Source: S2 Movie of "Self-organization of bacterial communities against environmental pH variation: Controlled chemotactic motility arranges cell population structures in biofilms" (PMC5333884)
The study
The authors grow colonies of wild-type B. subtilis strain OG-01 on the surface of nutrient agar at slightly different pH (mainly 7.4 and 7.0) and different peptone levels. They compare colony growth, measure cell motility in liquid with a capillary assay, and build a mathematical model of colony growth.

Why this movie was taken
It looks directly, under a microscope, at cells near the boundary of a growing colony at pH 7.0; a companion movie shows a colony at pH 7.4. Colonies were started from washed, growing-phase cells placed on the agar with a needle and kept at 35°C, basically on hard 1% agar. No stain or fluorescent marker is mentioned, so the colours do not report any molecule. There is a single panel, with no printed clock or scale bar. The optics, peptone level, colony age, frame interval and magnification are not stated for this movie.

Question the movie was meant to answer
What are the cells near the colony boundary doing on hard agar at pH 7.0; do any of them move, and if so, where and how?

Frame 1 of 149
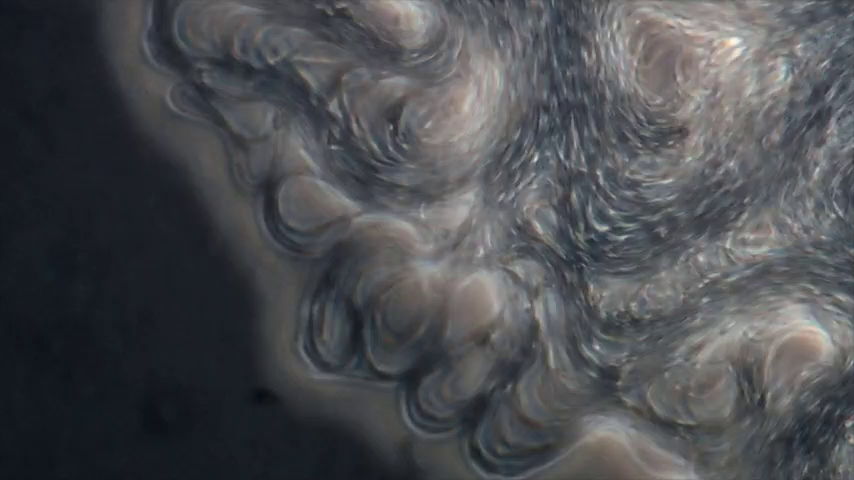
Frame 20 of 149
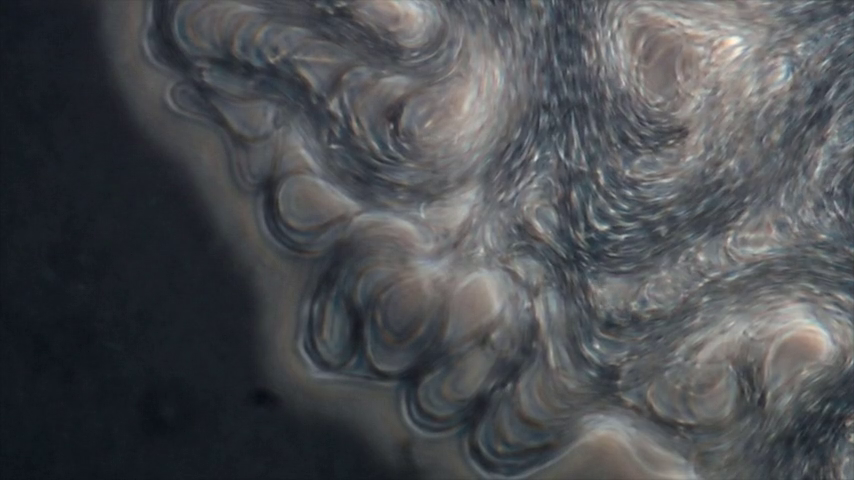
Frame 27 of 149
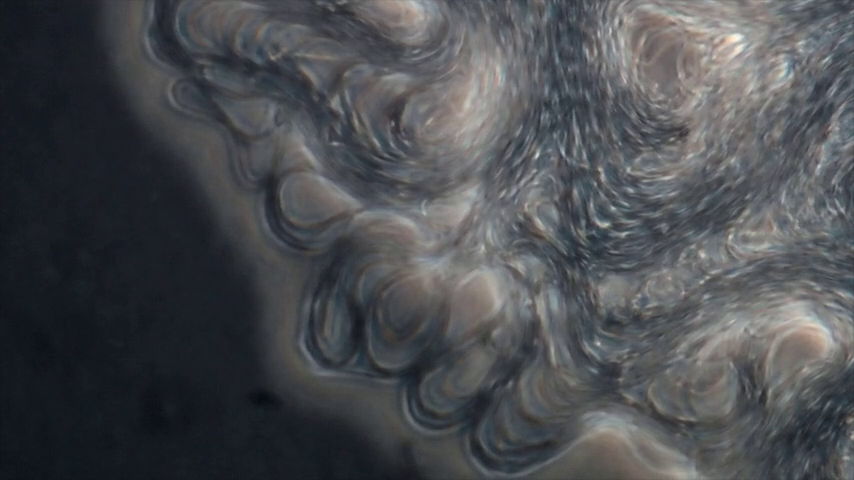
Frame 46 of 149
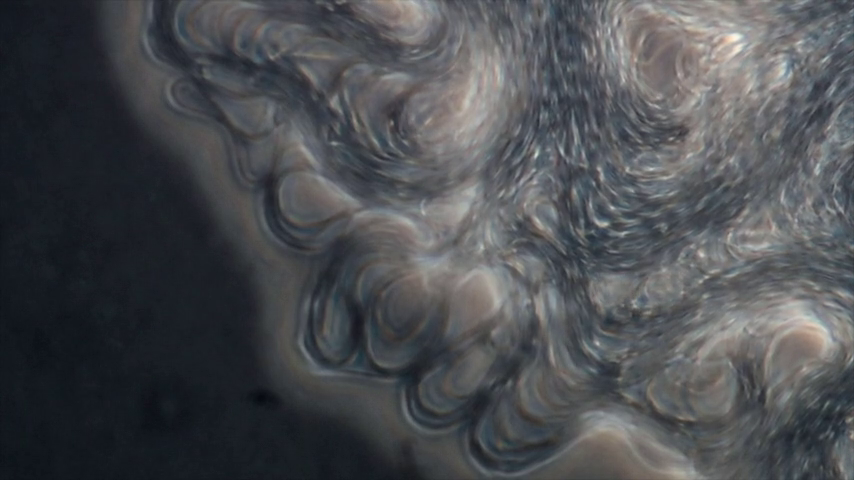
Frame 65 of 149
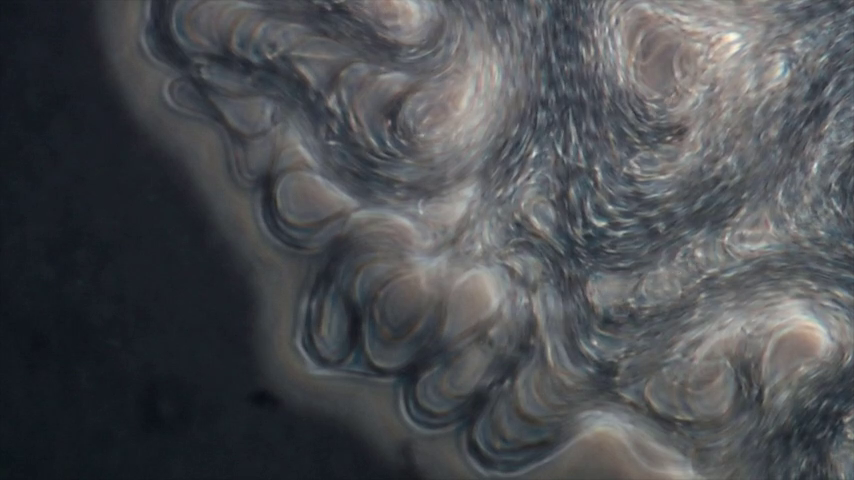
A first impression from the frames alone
Swirl-like order is frozen, and motion is found in the less ordered places. Seen: the lanes look like a snapshot of a swarm, but their individual streaks keep position and shape from first to last frame, while several granular or disordered sites change. This reverses the usual expectation that aligned swirls mark collective swimming. Inference: the lanes may be a fossil of earlier flow that jammed as liquid was lost, or alignment produced by growth stress. These histories differ greatly in what they imply about how the colony formed.

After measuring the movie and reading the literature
Still swirls, with a few moving patches between
The swirling lanes at this Bacillus colony's edge stay still, as the authors' account of immotile growing chains would predict, and the few changing patches lie somewhat more often, though not only, where the lanes are less tidy.

The first reader saw swarm-like lanes that stay still, saw change in granular places, and proposed that order is frozen while motion lives in disorder. The first part is right for this movie; the second is a weak tendency here and did not repeat.

What speaks against the rule comes first. In the pH 7.4 movie change is unrelated to local order (partial rho -0.02, p = 0.32). In the main movie raw change shows no simple relation to order (rho -0.06, p = 0.23), and 3 of 8 active clusters are more ordered than the median. One of the two largest is a set of aligned arcs, where bright spots seem to follow a lane.

What supports it: after registration, 70 of 72 highly ordered windows still match between the first and last frames, and only 2 of 72 change strongly over 32 frames, against 13 of 55 of the least ordered. The granular strip and the hub change by about half their contrast, named lanes by about 0.15, so the measure does detect change. With contrast and brightness held constant a modest link remains (partial rho -0.20, p = 0.016), though not in the highest-contrast third. It may be partly circular, since moving cells blur the local pattern.

The two histories offered, jammed flow and growth alignment, are not equally open. The authors write that most boundary cells do not move and form long chains by proliferation without separation, with a minority swimming locally, and that they did not quantify this. No figure or supplement plots it. Elsewhere, chaining B. subtilis with mutated flagellin makes aligned domains and edge lobes by growth and buckling (PMC6533293); aligned chain loops form at colony edges, and a flagellin mutant expands nearly normally (PMC4403855). Pockets of motile cells near the edge of chain-built biofilms are known too (PMC9486643). Swarms can trap cells in stationary aggregates (PMC9200279), but neither movie shows a swarm.

My reading is that growth-aligned, immotile chains make the lanes and motile pockets lie among them, perhaps more often where alignment is poor. Stillness and localised change are seen in one pH 7.0 movie. In the pH 7.4 movie the lane pattern persists by correlation, but the change measure is too noisy to call it still. Chain identity, growth origin and swimming are the authors' statements or inference, not tested here. What is new beyond the paper is a count and a weak gradient in one field.

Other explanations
1. Fossil of swarm flow that jammed as liquid was lost: about 5%. For: trapped swarmers form stationary aggregates at the swarm-to-biofilm transition (PMC9200279). Against: no swarm is seen in either movie; the authors describe chains made by proliferation on 1% agar. Untestable without history.
2. Motion really prefers disordered places: about 40% as a weak tendency in this movie's colony, about 10% as a general rule. For: 2/72 to 13/55 gradient, controlled partial rho -0.20, p = 0.016. Against: raw rho about 0, active ordered arcs, no trend in the highest-contrast third, no repeat in S1. It may be partly circular, since blurred or moving cells look less ordered in a single frame (inference).
3. Drift or focus artefact makes the active sites: under 5%. For: drift of 10 px; some sites brighten as patches. Against: discrete sites survive local gradient regression beside still lanes.
4. Cells replace one another unseen along lanes: about 5%. Against: two control-lane kymographs show no tracks. The frame interval is unknown, so it cannot be fully excluded.

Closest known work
Nearest: PMC5333884 (source, opened). Same: still chains, local swimmers, these movies. Left as new: counts, and a weak order-change gradient in one movie.
PMC9486643 (opened): channels and pockets of motile planktonic cells near the expanding edge of NCIB 3610 biofilms that grow as chains. Same: motile pockets among chains. Differs: strain, imaged from below, matrix mutants; I saw no order measure in the passages read.
PMC6533293 (opened): growth and buckling make nematic order and edge lobes in chaining B. subtilis with mutated hag. Differs: founding-cell time-lapse, no motile pockets.
PMC4403855 (opened): van Gogh bundles, loops of aligned chains at the edge; hag mutant expands almost as wild type. Differs: sliding, loops migrate.
PMC9200279 (opened): stationary aggregates of trapped swarmers. Differs: starts from an active swarm.
PMC6180060 (abstract only): growing E. coli colony as an active nematic.

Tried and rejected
Raw frame differences: drift dominates. Displacement search on residuals: always peaked at zero shift, so it gave no velocity or direction. Point-wise p values: replaced by torus-shift nulls because the maps are smooth. My earlier draft said the order link was unproven; the contrast-controlled test went against that and I changed it. S1's opposite trend (hot pixels more ordered, upper p = 0.046) is not claimed: it goes when x > 700 is left out (upper p = 0.31), where registration is poor and frames show a sharp ridge. A check failed on a syntax error and was rerun as a check.

